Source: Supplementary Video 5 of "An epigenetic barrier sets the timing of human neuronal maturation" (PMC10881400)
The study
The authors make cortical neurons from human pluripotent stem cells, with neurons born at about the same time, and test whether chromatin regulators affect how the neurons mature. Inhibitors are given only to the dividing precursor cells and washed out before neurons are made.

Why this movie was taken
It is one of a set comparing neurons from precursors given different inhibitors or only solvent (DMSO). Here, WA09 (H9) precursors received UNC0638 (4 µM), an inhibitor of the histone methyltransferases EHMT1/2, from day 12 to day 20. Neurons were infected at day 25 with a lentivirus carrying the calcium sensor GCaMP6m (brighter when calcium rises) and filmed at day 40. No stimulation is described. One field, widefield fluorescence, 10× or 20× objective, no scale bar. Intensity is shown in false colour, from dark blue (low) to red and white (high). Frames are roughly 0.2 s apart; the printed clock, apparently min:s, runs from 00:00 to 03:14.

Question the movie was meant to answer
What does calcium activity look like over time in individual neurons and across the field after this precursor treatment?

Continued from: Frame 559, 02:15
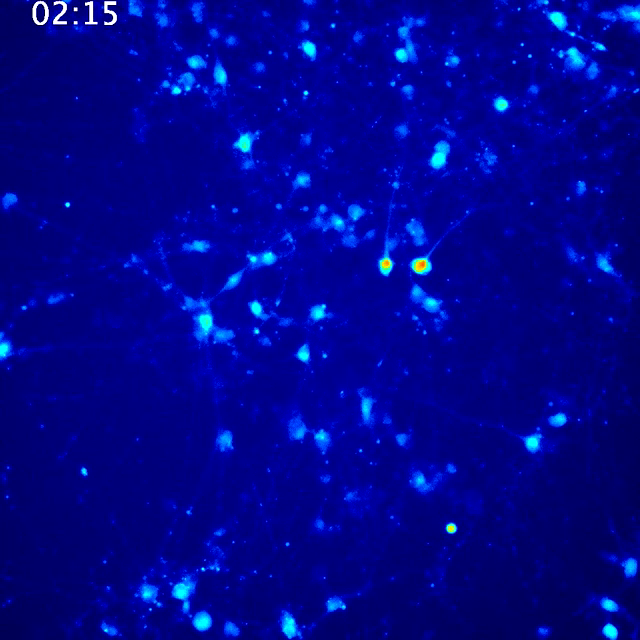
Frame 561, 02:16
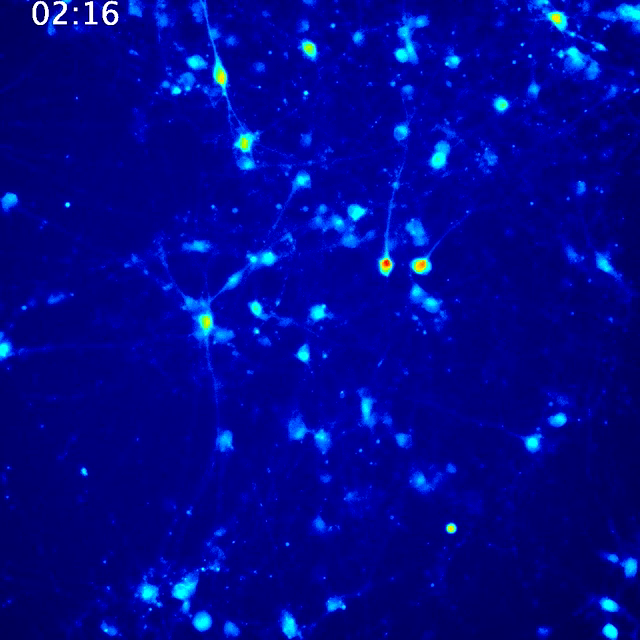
The neurons fire a tenth network burst, about 23 seconds after the ninth, so the longest gap so far was a delay rather than network exhaustion. Within about a second, GCaMP6m climbs most steeply in the upper-left neuron and along its processes, and also rises in the branched and brightest neurons and several central and upper somata. Fine neurites light up between separated cells, consistent with spikes spreading through axons and dendrites. The branched and brightest neurons remain below the saturation they reached in the ninth burst, so this is probably the early rise.

The preceding scattered firing failed to recruit the network, perhaps because the active cells were poorly connected or the others had not recovered.

The weakly coupled soma was already high and hardly changes. That gives no sign of strong inhibition at burst onset, although its earlier fall came later in a burst. The lower-right pair and the round cell also stay steady, so recruitment remains selective.

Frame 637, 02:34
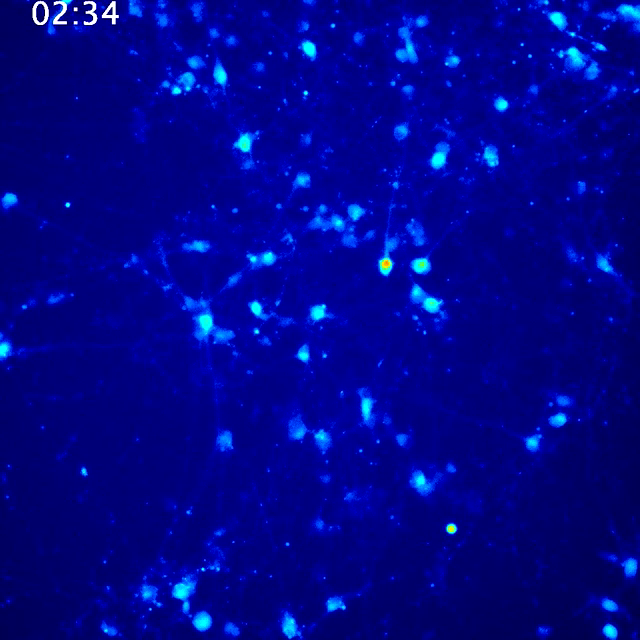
The neurons carry the tenth burst to its peak and then clear its calcium, with no eleventh network burst visible by 02:34, about 18 seconds after onset. By 02:19 the brightest neuron saturates, the branched neuron is near its maximum and several central somata have joined, so 02:16 was indeed the early rise. Most are fading by 02:22; the branched and brightest neurons again decline more slowly.

The weakly coupled soma dims slightly at the peak, then fades through 02:34 without its usual rebound. Its firing has probably fallen, perhaps through slow afterhyperpolarization or loss of synaptic drive; inhibition remains possible, but the missing rebound does not specifically favour it.

Below it, two touching somata behave differently: the triangular one joins the burst, the other brightens alone at about 02:25 to 02:31 and then fades. Contact therefore does not predict co-activation. A lower-right corner soma rises within about two seconds of the burst onset and stays high to 02:25, so recruitment probably reaches that region, with longer firing or slower clearance there. A soma at the edge of the central cluster and an upper-right soma brighten around 02:30 to 02:31, and the branched neuron steps up slightly at 02:33, continuing scattered activity.

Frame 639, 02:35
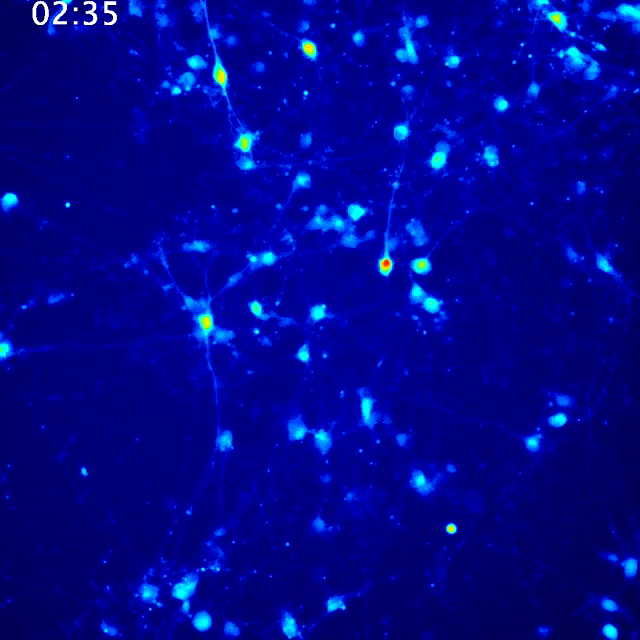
The neurons start an eleventh network burst, about 19 seconds after the tenth, so the 23-second gap before that one did not begin a steady slowdown. Onsets 8 to 23 seconds apart suit a network that must recover after each burst and then ignites at a variable moment, though slow pacemaker neurons could also contribute.

Within about a second, GCaMP6m climbs steeply in the upper-left neuron and its processes above and below, in the branched neuron and its descending process, and in separated upper-edge somata. The soma along the brightest neuron's process also rises. The brightest neuron gains less and is not yet saturated, so this is probably the early rise.

The weakly coupled soma, which had been fading for many seconds, also turns upward in the same half-second, and its process brightens. It may therefore be joining this burst, so weak coupling need not mean no coupling. In the touching pair below, the triangular soma gains slightly and the other does not, again showing separate drive. The round cell stays steady.

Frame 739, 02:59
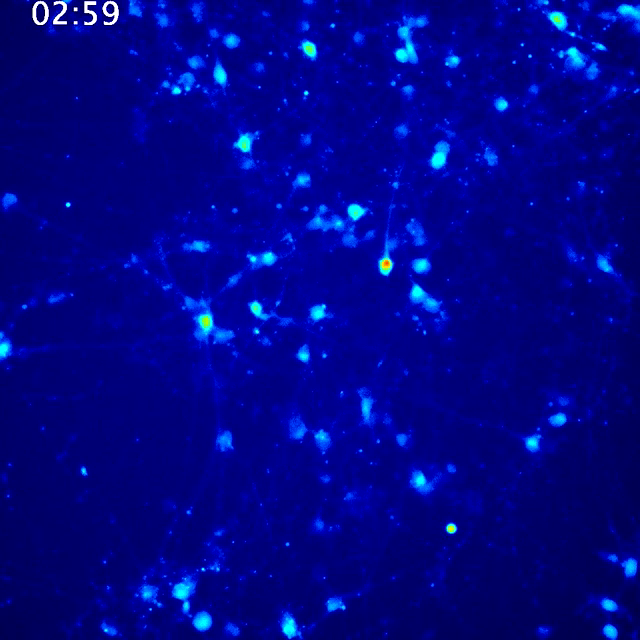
The neurons finish the eleventh burst and fire a twelfth, starting at about 02:49, roughly 14 seconds after the eleventh began. By 02:39 the branched neuron has climbed further and the brightest neuron saturates, confirming that 02:35 was the early rise. Both are lower by 02:47, rise again to near saturation by 02:51, then decline to 02:59, while the upper-left neuron has largely faded by 02:55.

The weakly coupled soma did join the eleventh burst: its signal climbs for about two seconds with the rest, levels off near 02:37 and falls steadily to 02:49. It then misses the twelfth burst from that low level, so its coupling is conditional, perhaps because its excitatory input is near threshold.

The spindle-shaped cell responds modestly in the eleventh burst but lights up more strongly in the twelfth, with its process into the central cluster. Recruitment therefore changes between bursts even for one cell, probably with its synaptic input and recovery.

Scattered firing continues. A lower soma fires alone at about 02:48, a soma near the upper-left neuron brightens after the burst and stays raised at 02:59, and at about 02:57 the soma at the edge of the central cluster and a few upper cells brighten together without igniting the network.

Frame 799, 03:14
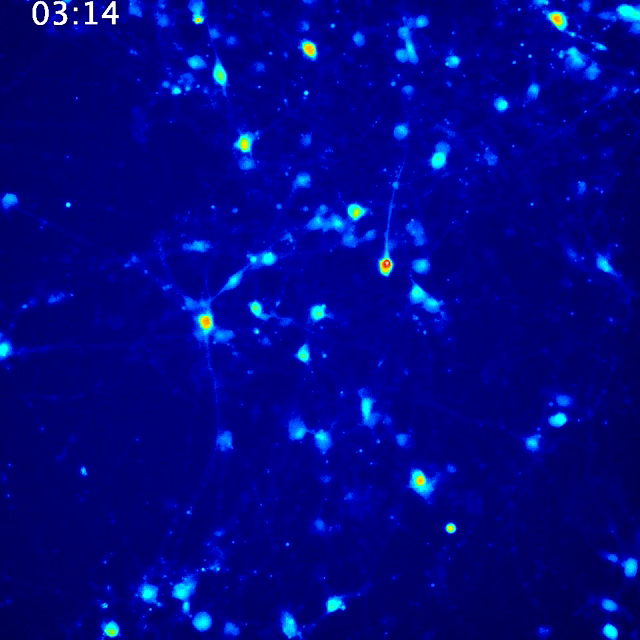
The neurons fire a thirteenth shared burst from about 03:07, some 19 seconds after the twelfth, so recurrence stays irregular but persists to the end of the movie. Calcium in the branched neuron clears to a low level by 03:06, while an upper-edge soma is already rising. By 03:09 the upper-left and branched neurons, the soma along the brightest neuron's process and several central somata are high, and the brightest neuron saturates. The soma along that process is fading toward baseline by 03:14, whereas the branched and brightest neurons again clear slowly.

Local firing continues alongside. At 03:02 the spindle-shaped cell and the soma just above the weakly coupled one brighten without igniting the network. The weakly coupled soma misses this burst, although it joined the one at 02:35. A lower central neuron keeps climbing through 03:14, and one at the lower-left edge brightens as the burst fades.

These cells thus combine probable recurrent coupling with independent excitability. Whether precursor EHMT1/2 inhibition advanced this cannot be told from this field alone.

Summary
These human cortical neurons fire on their own and, probably through recurrent synapses, in shared bursts. Spikes open calcium channels, so GCaMP6m brightens in somata and neurites within about a second, then fades over seconds as calcium is cleared. I count thirteen shared bursts: one at or before 00:00, then starting near 00:15, 00:28, 00:47, 01:05, 01:18, 01:26, 01:39, 01:53, 02:16, 02:35, 02:49 and 03:07. Intervals between the timed onsets run from about 8 to 23 seconds, irregular enough to suit variable recovery and ignition better than a strict pacemaker. Some bursts reignite within seconds, as at 00:52 and 01:57, and smaller partial events occur, including at 00:08, 00:26 and 00:41.

Recruitment was selective but not confined to one region. Each timed burst drew in roughly 35 to 45% of the detected cells and processes, with a similar share in the upper, central and lower field and smaller rises below. Other neurons fired off the rhythm: a lower-edge cell at 00:45 to 00:46, and the weakly coupled soma beside the brightest neuron for much of 01:52 to 02:16. The round, process-free cell never showed a transient; it only dimmed slowly, as bleaching would produce.

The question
The movie answers the descriptive question clearly for this field. Individual neurons show repeated transients of different duration and timing, and many rise together in recurring bursts. The 00:47, 01:05, 01:39, 01:53, 02:16 and 02:35 onsets show this best. The 00:45 to 00:46 and 02:15 frames show independent firing, and 03:14 shows activity lasting to the end.

It answers only partly for amplitude and frequency: the brightest cells saturate, the false-colour display is not a linear scale, slow bleaching lowers the signal, and GCaMP6m does not resolve single spikes. The paper's DMSO field at the same age looks different: its neurons fire, but never more than about 20% of the detected cells rise together, and pairs of cells are far less correlated (mean about 0.1, against 0.5 here). That is consistent with more advanced network coupling after EHMT1/2 inhibition, but one field per condition cannot separate treatment from cell density or culture variation. Replicate fields and ΔF/F traces are needed.

The coupling mechanism is not shown here. In other hPSC-derived cortical networks, blocking AMPA/kainate or NMDA receptors reduces activity, showing that network events involve synaptic input [PMC6868015]. Another study suggests the earliest synchrony depends on gap junctions and less depolarizing GABA rather than GABA-A signalling [PMC5845705]. Glutamate-receptor and gap-junction blockers would tell these apart.

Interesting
First, the weakly coupled soma is mostly out of step. It fires between the 01:18 and 01:26 bursts, about two to three seconds late at 01:42, about a second early at 01:52, and steadily from 02:00 while the network is quiet. Yet it clearly joins the 02:35 burst and misses the next two. Its coupling therefore seems conditional: weak excitatory input near threshold, its own rhythm, or inhibition in some bursts. The mismatch is well supported; inhibition is a guess, since GABA can still excite immature neurons. Patch recording during bursts, receptor blockers and cell-type staining would separate these.

Second, the branched and brightest neurons keep a long calcium tail after bursts, while the central-cluster soma and the soma along the brightest neuron's process return to baseline within a few seconds. The slow tail is not unique to them: an upper-right neuron and the branched neuron's neighbour do the same. Longer spiking, weaker extrusion or sensor buffering could explain it. Simultaneous voltage recording and a low-affinity calcium dye would test these.

Third, the opening frames show more neurite signal than most later bursts. Part of this is probably imaging: quiet cells and empty background also dim over the first seconds, and the DMSO and untreated fields start the same way. Illumination onset may also provoke firing, since many cells here rise again together at about 00:02. Repeated dark intervals, varied light power and a calcium-insensitive fluorophore would test this.

